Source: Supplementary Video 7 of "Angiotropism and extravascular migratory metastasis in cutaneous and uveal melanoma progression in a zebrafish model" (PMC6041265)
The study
The authors culture human cutaneous and uveal melanoma cells with endothelial tubules, and inject them into the yolk of 2-day-old zebrafish embryos, to study how tumour cells interact with blood vessels and move.

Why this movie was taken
It is a 3D reconstruction, made in Imaris, of a zoomed-in live confocal recording (Video S6, cropped from S5). One C8161-GFP human cutaneous melanoma cell (green) is followed at the caudal vein of a living, anaesthetised Tg(kdrl:Hsa.HRAS-mCherry) embryo, whose endothelial cells express mCherry (red). The shapes are computed surfaces, not raw fluorescence. Single view on a black background with a grid; grid spacing is not given, and there is no scale bar or clock in the frames supplied. The source recording began about 30 h after injection, with one acquisition every 25 min for 10 h (25x oil objective). The file has more distinct frames than that implies, so how playback maps to real time, and whether the viewpoint moves, is unsure.

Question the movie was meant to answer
Where is the tumour cell relative to the vessel wall, and do its position and shape change over time?

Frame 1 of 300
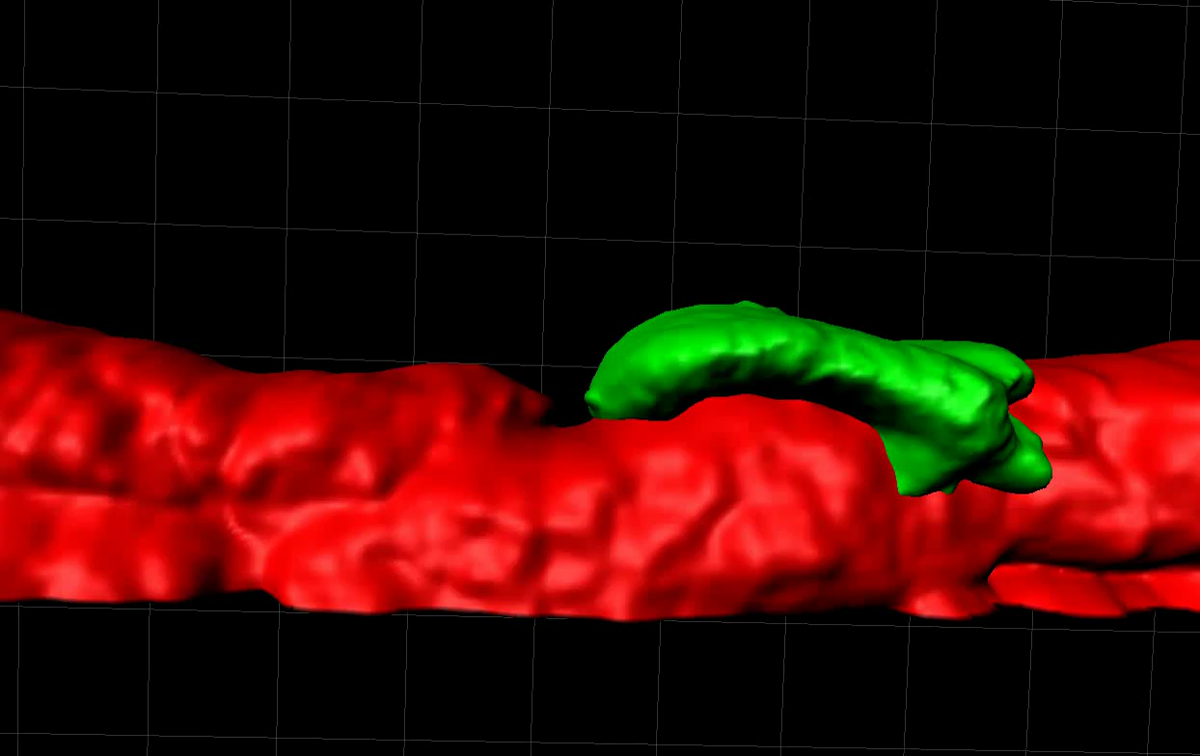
The melanoma cell lies stretched along the caudal vein, against the outer (abluminal) face of its wall, in a posture that suggests adhesion and perhaps crawling rather than drifting in blood. Its body curves over a bulge in the endothelium, with a tapered tip at one end and several blunt lobes spread on the wall at the other. The dark band under the arch is the cell's shaded underside, not an open space. In the source fluorescence GFP meets the mCherry-marked wall all along the body, and the lobes reach past that line over the side of the vein, so the cell probably holds on along most of its length.

The vein returns blood from the tail toward the heart through a tube of thin, joined endothelial cells, outlined here by membrane-targeted mCherry. The reconstruction shows it upside down: in the fish, the cell sits on the vein's ventral side and the rest of the venous plexus lies dorsal to it. Cells injected into the yolk can reach the tail through the circulation, arrest and cross this wall; this cell probably did so, but that came before the recording. In other work, melanoma cells also spread along the outside of vessels, a behaviour called angiotropism, linked to the endothelium by a laminin-containing matrix (PMC4822155).

The movie tests whether this cell stays on the wall, moves along it or crosses it, and whether it changes shape as it does. One still cannot show which end leads, and the opaque vein would hide any part inside the lumen.

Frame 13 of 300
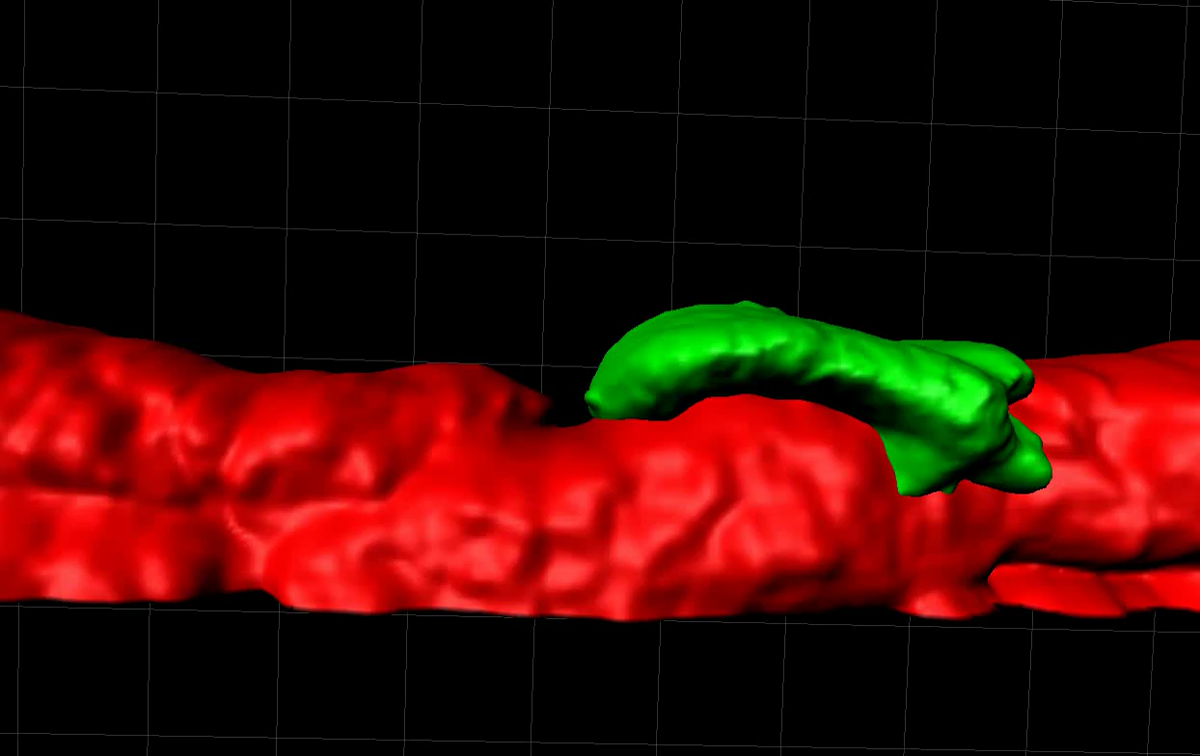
The melanoma cell and the vein wall show no visible change: the arched body, the tapered tip and the blunt lobes all keep the same shape and the same places on the endothelium. Even the fine relief of the vein surface is identical. A living wall re-imaged 25 minutes later would be expected to differ at least slightly, so these frames probably repeat a single acquisition. The stillness therefore says nothing yet about whether the cell is firmly anchored, pausing between protrusions or slowly crawling.

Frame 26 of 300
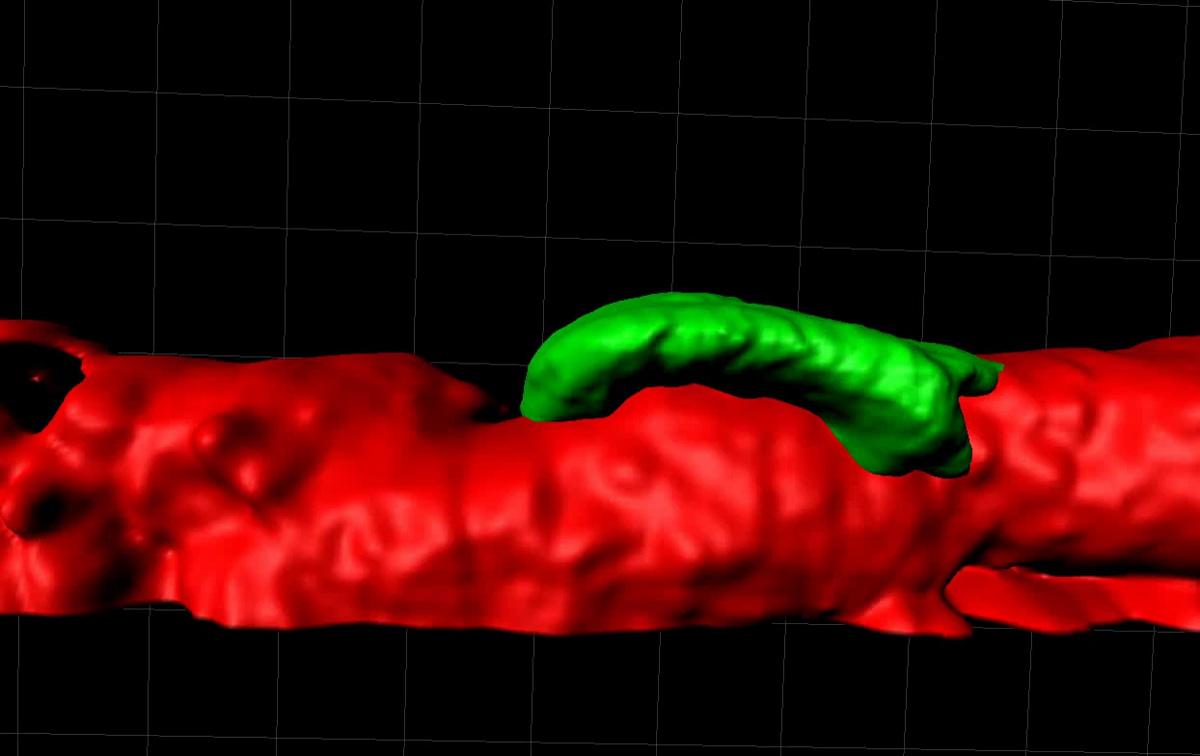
The melanoma cell is remodelling its lobed end while keeping its grip on the vein. The two blunt lobes at that end shorten, and by the current frame one is a compact foot on the wall and the other a thin, pointed remnant. The opposite tip broadens from a point into a blunt foot. Local loss of adhesion with actomyosin contraction probably pulls the lobes in, as at the rear of a crawling cell, though they could equally be exploratory protrusions that failed.

The whole cell shifts along the vessel axis, but the bulge beneath its arch and the nearby vessel branch move the same way by a similar amount. Most of this is therefore tissue growth or drift, not yet clear crawling.

Away from the cell, a gap in the endothelial surface appears and widens, perhaps through plexus remodelling, or because mCherry fell below the surface threshold.

The changes come in two steps separated by identical frames, which supports repeated acquisitions, probably about 50 minutes in all.

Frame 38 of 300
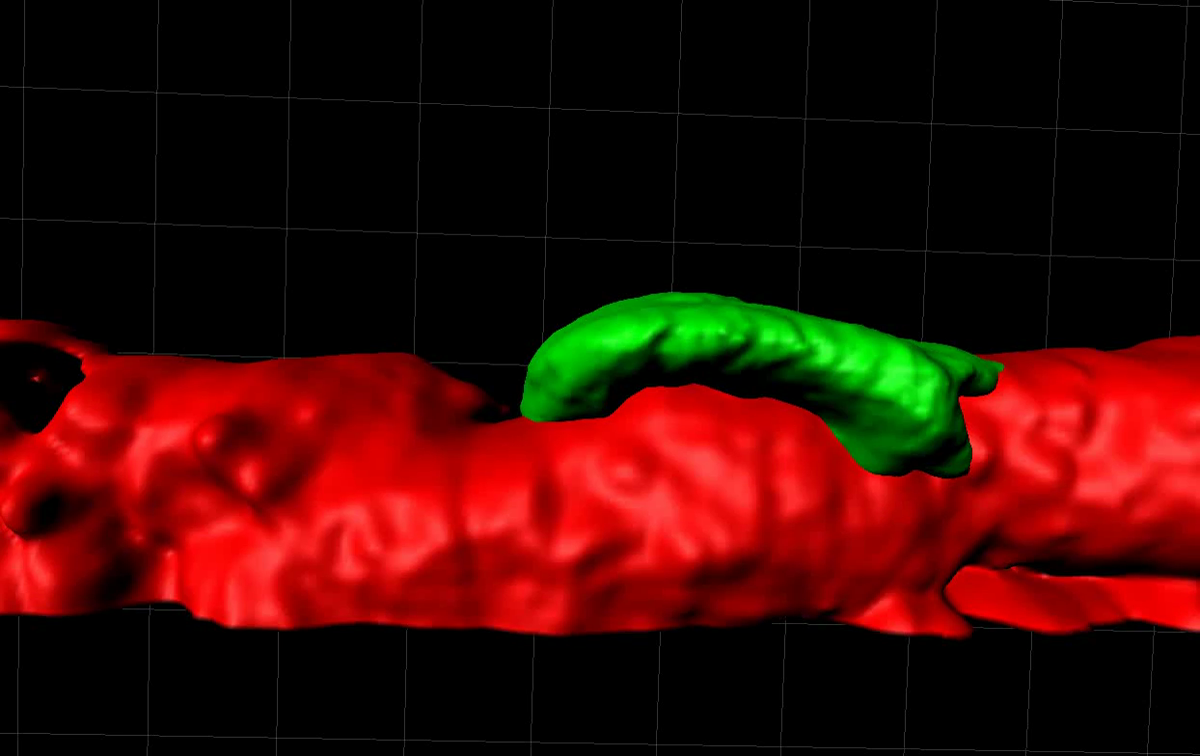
The melanoma cell and the vein show no visible change: the arched body, the broadened tip, the compact foot and the thin remnant lobe beside it all hold the same outline on the same patches of endothelium. The gap in the distant endothelium and the nearby vessel branch are equally fixed.

Because the fine relief of the living wall is also identical, this is most likely one acquisition held on screen, not a pause in the cell's motility. A hold of about a dozen frames fits roughly 24 or 25 acquisitions spread over 300 frames, so each hold probably stands for one 25-minute interval.

The cell therefore still lies over the vein's bulge with both ends on the wall. Whether the remnant lobe will finish retracting, as a trailing edge would, or extend again, as an exploratory protrusion might, remains open.

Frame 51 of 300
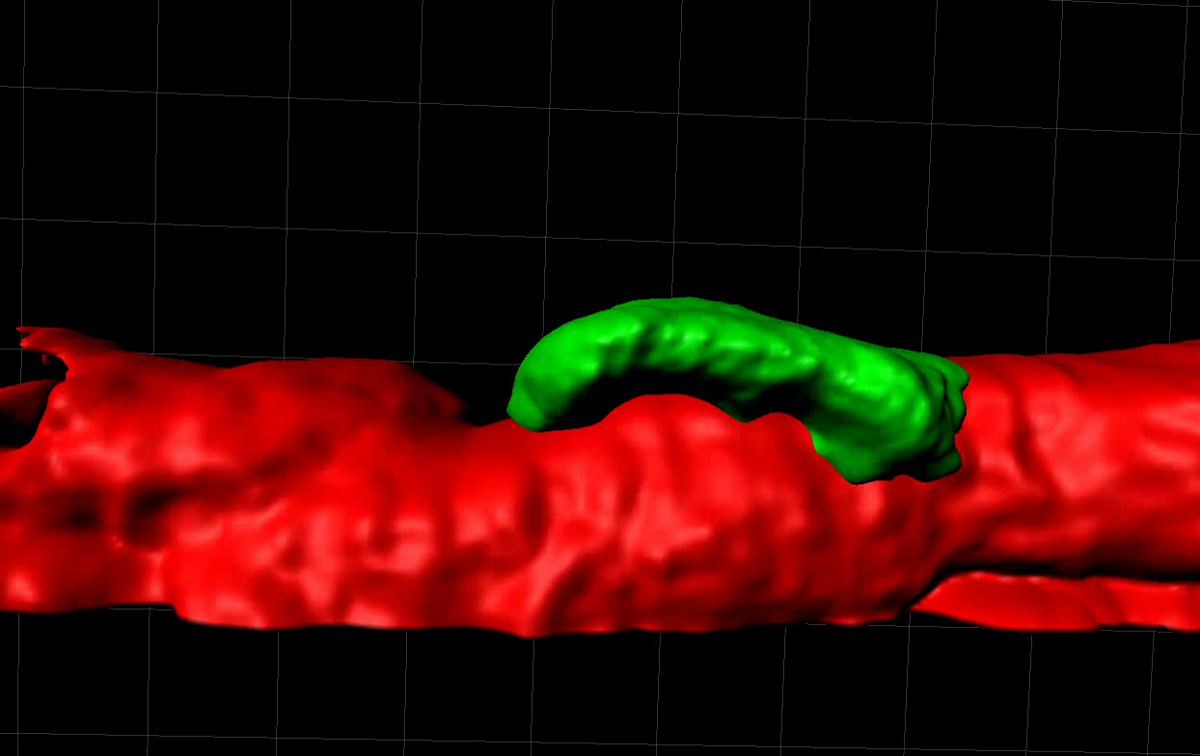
The melanoma cell finishes drawing in its thin remnant lobe while the foot beside it stays on the vein wall. The lobe thins to a point, then merges into a blunt, scalloped end, making the cell slightly shorter from tip to tip. This fits local release of adhesion with actomyosin contraction, as at a trailing edge. Yet the opposite end extends no clear new protrusion, and its small advance is no greater than the shift of the wall bulge beneath, so net crawling is still unproven. A failed exploratory lobe remains possible.

The endothelial outline changes too: a second low hump appears under the arch near the foot, and a small spur beside the vessel branch disappears. The distant gap partly fills, then changes shape again, which weakens my earlier suggestion of plexus remodelling and favours mCherry signal near the surface threshold.

These changes again come in two steps, probably two acquisitions about 25 minutes apart.

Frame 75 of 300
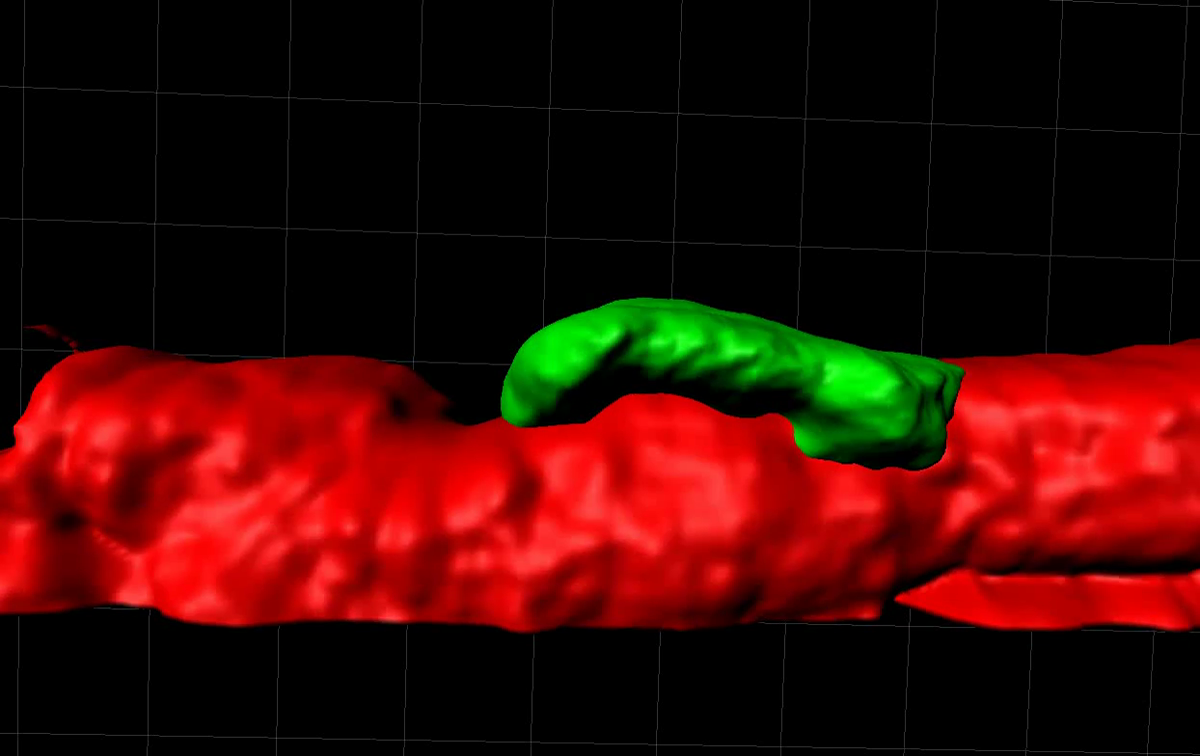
The melanoma cell consolidates its foot on the vein wall without clearly travelling. The scalloped end smooths into a broad, flat-bottomed foot that reaches less far down the side of the vessel, while the opposite tip stays in contact and narrows slightly. The small lobes along that edge were probably drawn in as cortical actomyosin contracted, or lost local adhesion. The endothelium rising around the foot could also hide part of it.

The foot shifts along the vein, but the bulge under the arch and the tip of the nearby branch move the same way by a similar amount, and the cell's far tip by less. The cell is therefore probably carried with the tissue while reshaping one end, and directed crawling remains unproven.

The distant endothelial opening largely closes, leaving a thin sliver, while a small pit appears elsewhere. This again favours mCherry near threshold over true remodelling. All changes fall in one step, probably a single 25-minute interval.

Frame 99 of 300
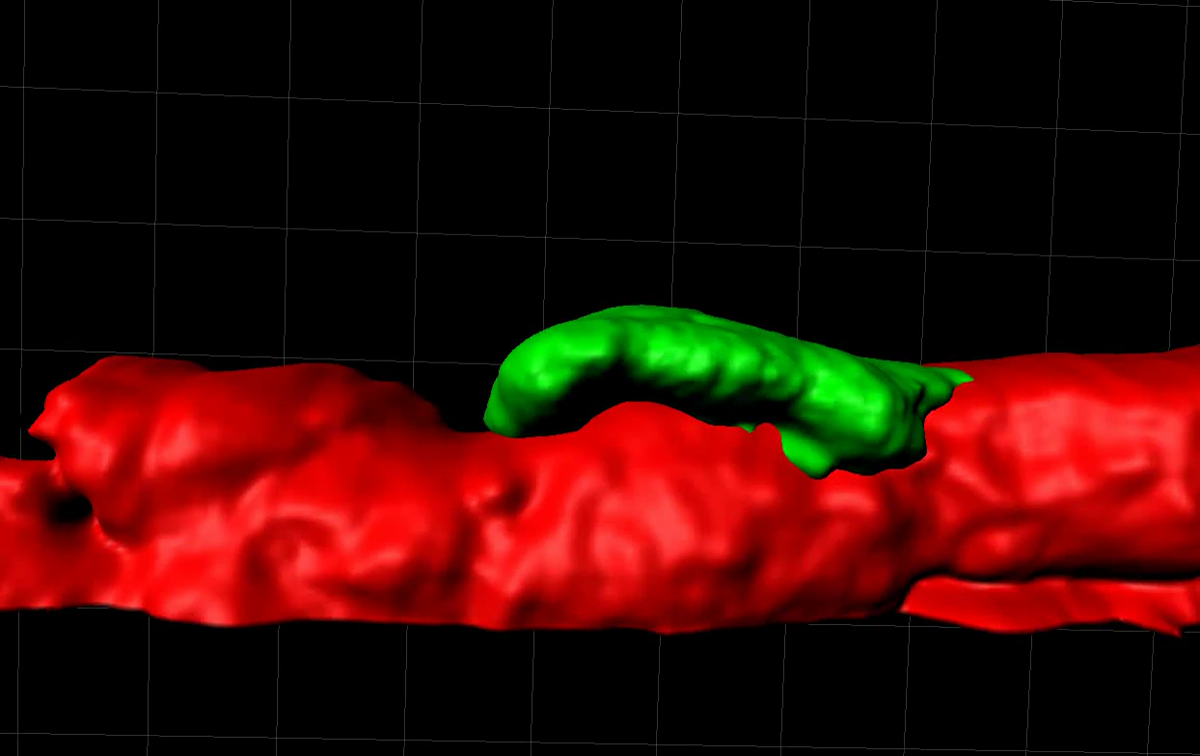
The melanoma cell is reshaping its foot again, this time into separate contacts. The broad, flat-bottomed base is divided into a small blunt knob on the vein wall and a tapered spike along the vessel, while the edge between them draws back. This weakens my view that the foot had consolidated: its adhesions are probably still turning over. The spike could be a new actin-driven protrusion, or a retraction tail still attached as contracting cortex pulls in around it.

The opposite tip moves the other way, so the cell lengthens slightly, but the wall bulge beneath the arch shifts about as far as that tip. The branch tip does not follow this time, so simple drift of the whole tissue fits less well. The cell is stretching between its contacts without clear net crawling.

The distant endothelial opening reappears where it had narrowed. That recurrence suggests a real thin spot or a space between channels, drawn variably as mCherry crosses threshold.

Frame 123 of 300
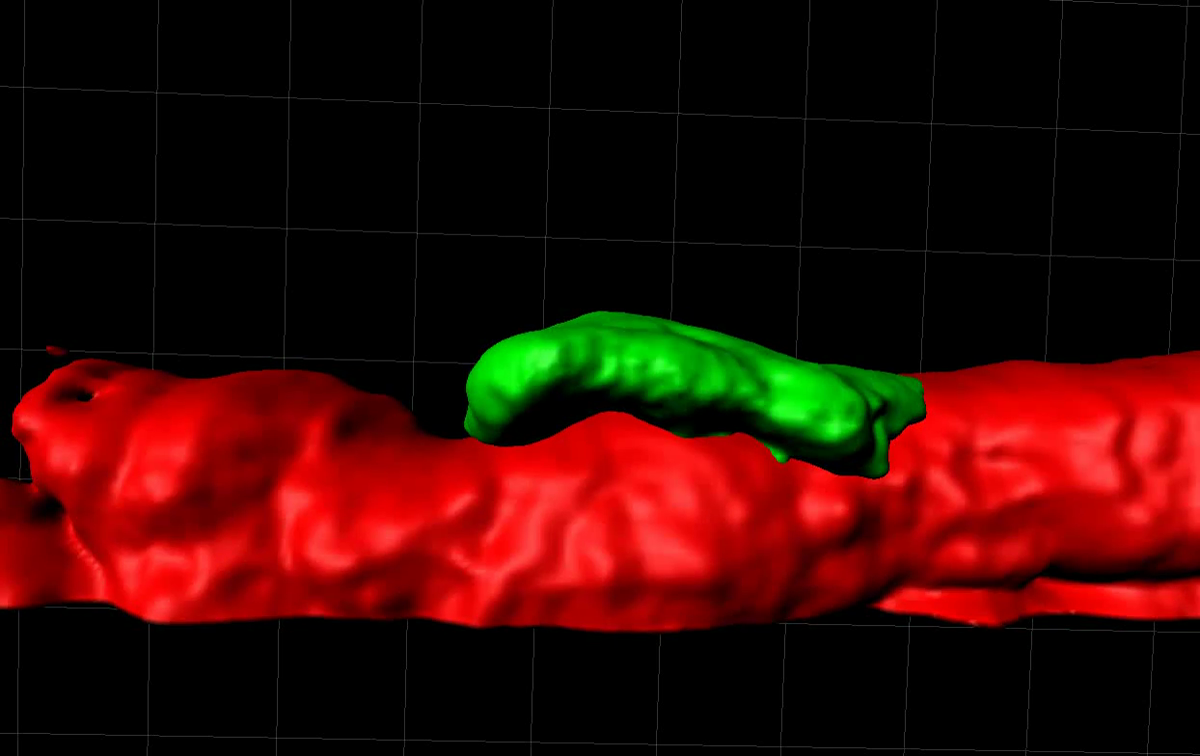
The melanoma cell is drawing in the spike it had along the vessel, so the spike was not the start of a lasting advance. It shortens and blunts, then ends as a broad stub. Beneath it, the knob on the wall is reduced to a small point while another narrow foot reaches down closer to the cell's end. Adhesions there probably keep detaching and re-forming as actomyosin contracts, although the endothelium could hide part of the base.

The opposite end thickens and rounds, and the crest of the arch shifts toward it, perhaps as contraction pushes cytoplasm that way. Yet that tip moves about as far as the wall bulge and the branch tip, which now travel together again. Only the spike end clearly outpaces the tissue, so the cell shortens on the wall: one end behaves like a rear, but no front has gained ground.

The changes come in two steps, probably two acquisitions. The distant opening narrows again.

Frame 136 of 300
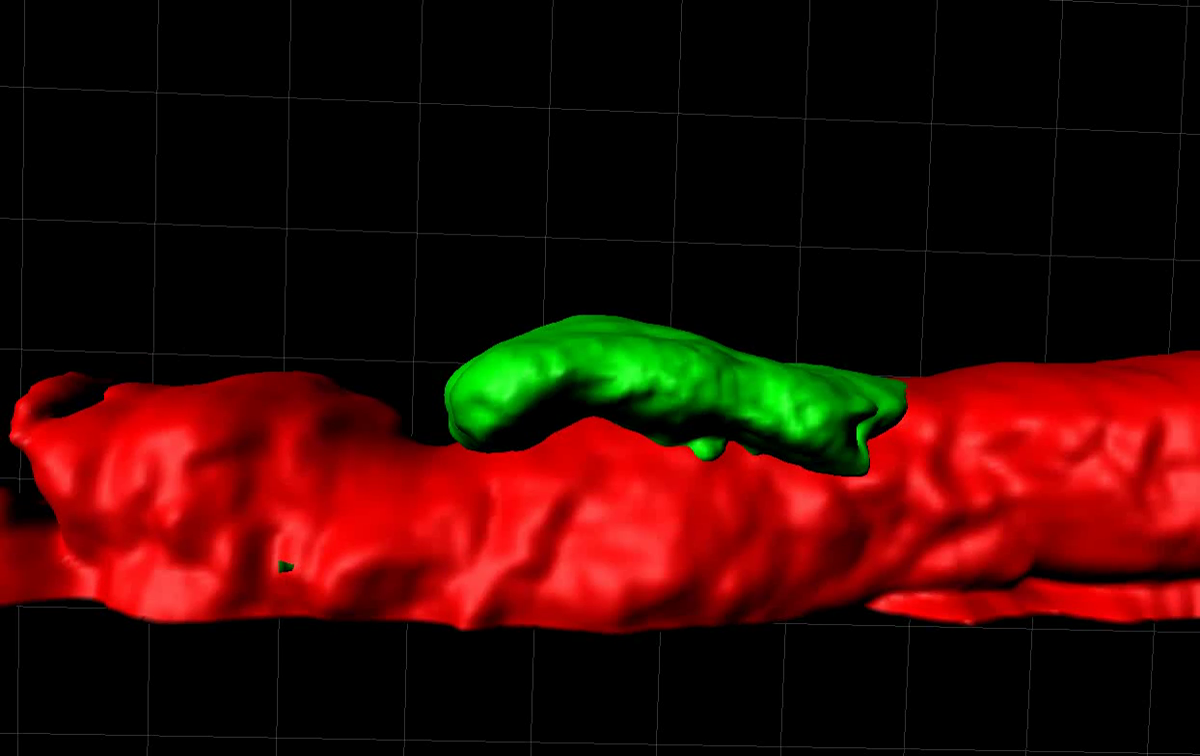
The melanoma cell keeps its length and is carried with the vein while it reworks its underside. Both ends and the wall bulge beneath the arch shift the same way by nearly the same amount, although the nearby branch moves less, so the local wall is probably deforming as well as drifting. The shortening seen earlier has paused, and neither end gains ground on the wall beneath.

The pointed contact under the cell is gone, and a rounded bead now sits closer to mid-body. It lies much farther along than wall movement would carry the old contact, so it is probably a new protrusion, perhaps a small bleb or adhesive foot, though the wall could hide its connections. The end foot and stub stay distinct around a clear notch, consistent with two separate contacts.

The distant opening widens again, and a tiny GFP-positive speck shows in the wall far from the cell. At this acquisition the source recording has a faint GFP streak within the vein's outline there, beside a neighbouring melanoma cluster, so the speck is probably part of a short-lived process or passing fragment. One step and then a hold suggest a single acquisition.

